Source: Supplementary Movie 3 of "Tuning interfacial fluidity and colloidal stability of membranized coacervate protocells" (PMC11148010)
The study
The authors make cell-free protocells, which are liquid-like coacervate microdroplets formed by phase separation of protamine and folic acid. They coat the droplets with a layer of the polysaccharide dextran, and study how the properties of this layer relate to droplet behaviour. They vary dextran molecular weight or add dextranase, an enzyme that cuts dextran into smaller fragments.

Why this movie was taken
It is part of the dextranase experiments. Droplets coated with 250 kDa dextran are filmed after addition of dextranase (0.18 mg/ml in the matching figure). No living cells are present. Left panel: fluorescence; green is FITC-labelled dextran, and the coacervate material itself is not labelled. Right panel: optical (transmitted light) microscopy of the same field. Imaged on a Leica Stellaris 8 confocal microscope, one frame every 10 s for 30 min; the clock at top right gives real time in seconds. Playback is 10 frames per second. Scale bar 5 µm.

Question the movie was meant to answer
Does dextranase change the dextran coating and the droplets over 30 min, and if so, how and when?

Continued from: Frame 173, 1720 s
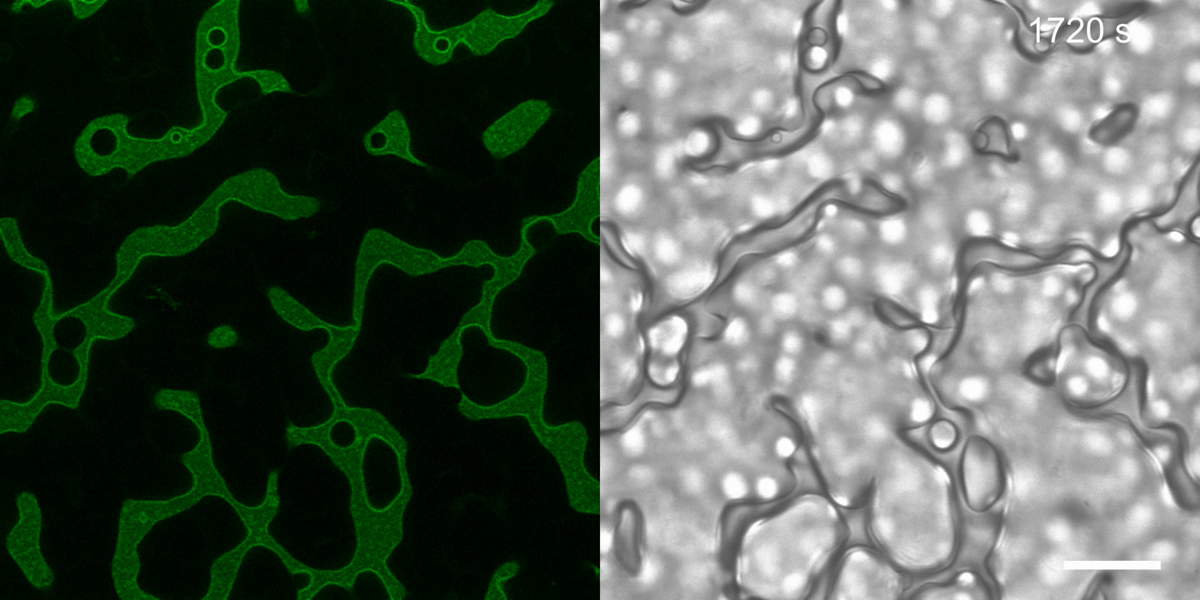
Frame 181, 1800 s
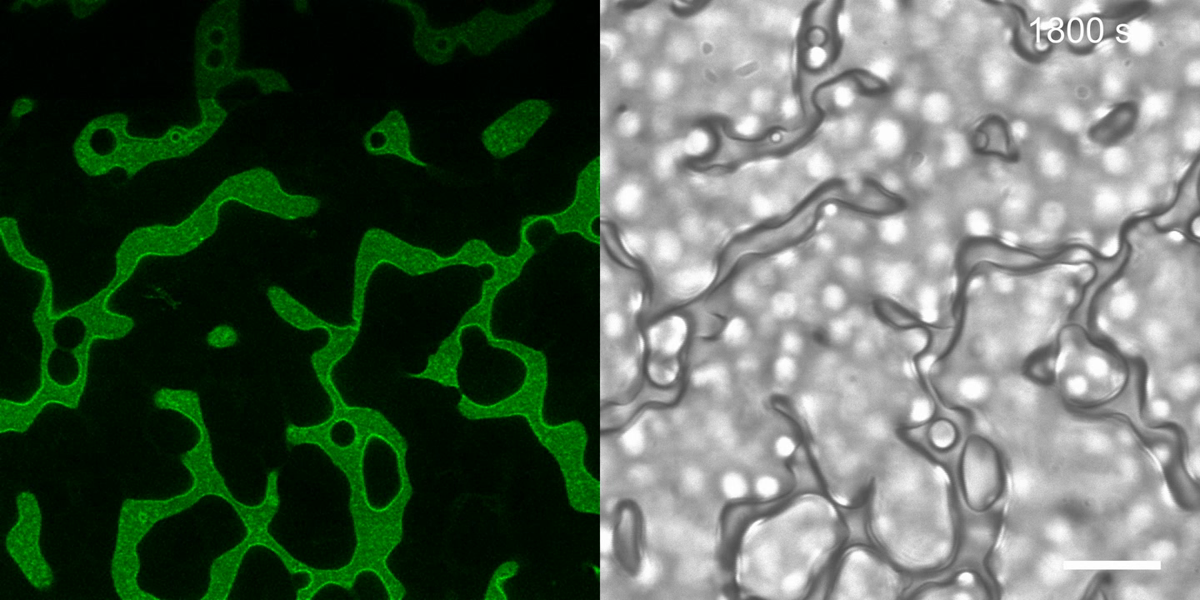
The coacervate network ends the recording arrested: no new fusion is clear in these 80 s, and its arms, narrow channels and enclosed pockets keep their outlines. The upper stacked pair is still two droplets, as is a small ringed droplet in the channel to its left, so residual coat or trapped fluid probably still protects some contacts. The two left-channel droplets are divided only by a very faint line. The rapid swings in FITC-dextran signal are not chemistry: boundaries blur and sharpen within 10 s, and at 1800 s a straight edge across the scan separates dim from bright. In the sharper frames the rims stand only about 1.2 times as high as the fluid, the weakest coat contrast since the network formed.

Over 30 min, the separate protocells became one pinned, dextran-lined liquid, with fusion starting within about 90 s, spreading over several minutes, then becoming rare. Dextranase shortening the coat's chains explains this best, leaving dextran that binds the interface for a long time but stabilises it poorly. A companion movie of 250 kDa-coated droplets without enzyme shows them crowding yet staying separate for 20 min, which supports that reading. With a label blind to chain length, this movie shows the loss of stability but not the cutting itself.

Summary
These protocells are protamine–folic acid coacervate droplets: liquids that tend to fuse to lower interfacial area unless their dextran coat keeps them apart. At 0 s crowded, touching droplets stayed separate, each ringed by FITC-dextran, with dark fluid between. By 10 s they had been stirred apart and the fluid carried label. The first doublets appeared by 90 s, and many droplets formed peanuts or chains by 110 s. Necks filled slowly by 170 s, and by 340 s most of the field was one branched, largely connected liquid, still lined by dextran. Until about 800 s the network coarsened: enclosed fluid pockets shrank, lobed bodies smoothed and small droplets were absorbed. Afterwards the large arms barely moved, while dextran cleared slowly from individual contacts. From about 1260 to 1800 s the network was effectively arrested, probably by pinning on the glass. The likeliest mechanism is that dextranase shortened the coat chains, leaving dextran that binds the interface but repels neighbours poorly. The cutting itself was not visible.

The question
The movie answers most of it. Droplets were separate at 0 s, fusing by 90–110 s, largely merged by 340 s and nearly static after about 1260 s. The coat changed in stages. Label entered the fluid within 10 s and rose again from about 60 s. Rims then held roughly 1.8 times the fluid signal from about 350 to 1430 s, so the coat stopped preventing fusion without being wholly lost. Rim contrast fell to about 1.2 times by 1740 s, which suggests late release, although faster bleaching of bound label could contribute. The authors' companion movie of 250 kDa-coated droplets without enzyme shows them crowding but staying separate for 20 min, so settling and glass contact alone do not explain the fusion. Inactivated enzyme, added with the same stirring, would be the remaining control.

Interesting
First, stability is lost while dextran remains at the interface. Retained fragments may be too short to repel neighbours sterically. A companion movie supports this: droplets coated with 70 kDa dextran, never treated with enzyme, also fuse while still ringed. The retention is clear, the cause a moderate inference. Measuring the chain lengths recovered from treated droplets would test it.

Second, contacts clear at very different times. Some opened within tens of seconds. The two droplets in the left channel lost most of the label between them only around 1030–1100 s and never rounded up, while the upper pair, touching from about 1000 s, kept a strongly labelled contact to 1800 s. Denser residual dextran or a trapped fluid film could protect them. The difference is well supported, the cause uncertain. Pushing droplet pairs together with optical tweezers, while measuring contact label, would separate these.

Third, bright spots over the merged layer roughly double from about 90 near 340 s to about 210 at the end, and hold position late on. Known droplets in the channels look bright in the same light and fluid looks dark, so settled droplets or coacervate domes fit better than fluid vacuoles, though not conclusively. Confocal z-stacks with labelled protamine would decide: droplets would be bright, vacuoles dark.

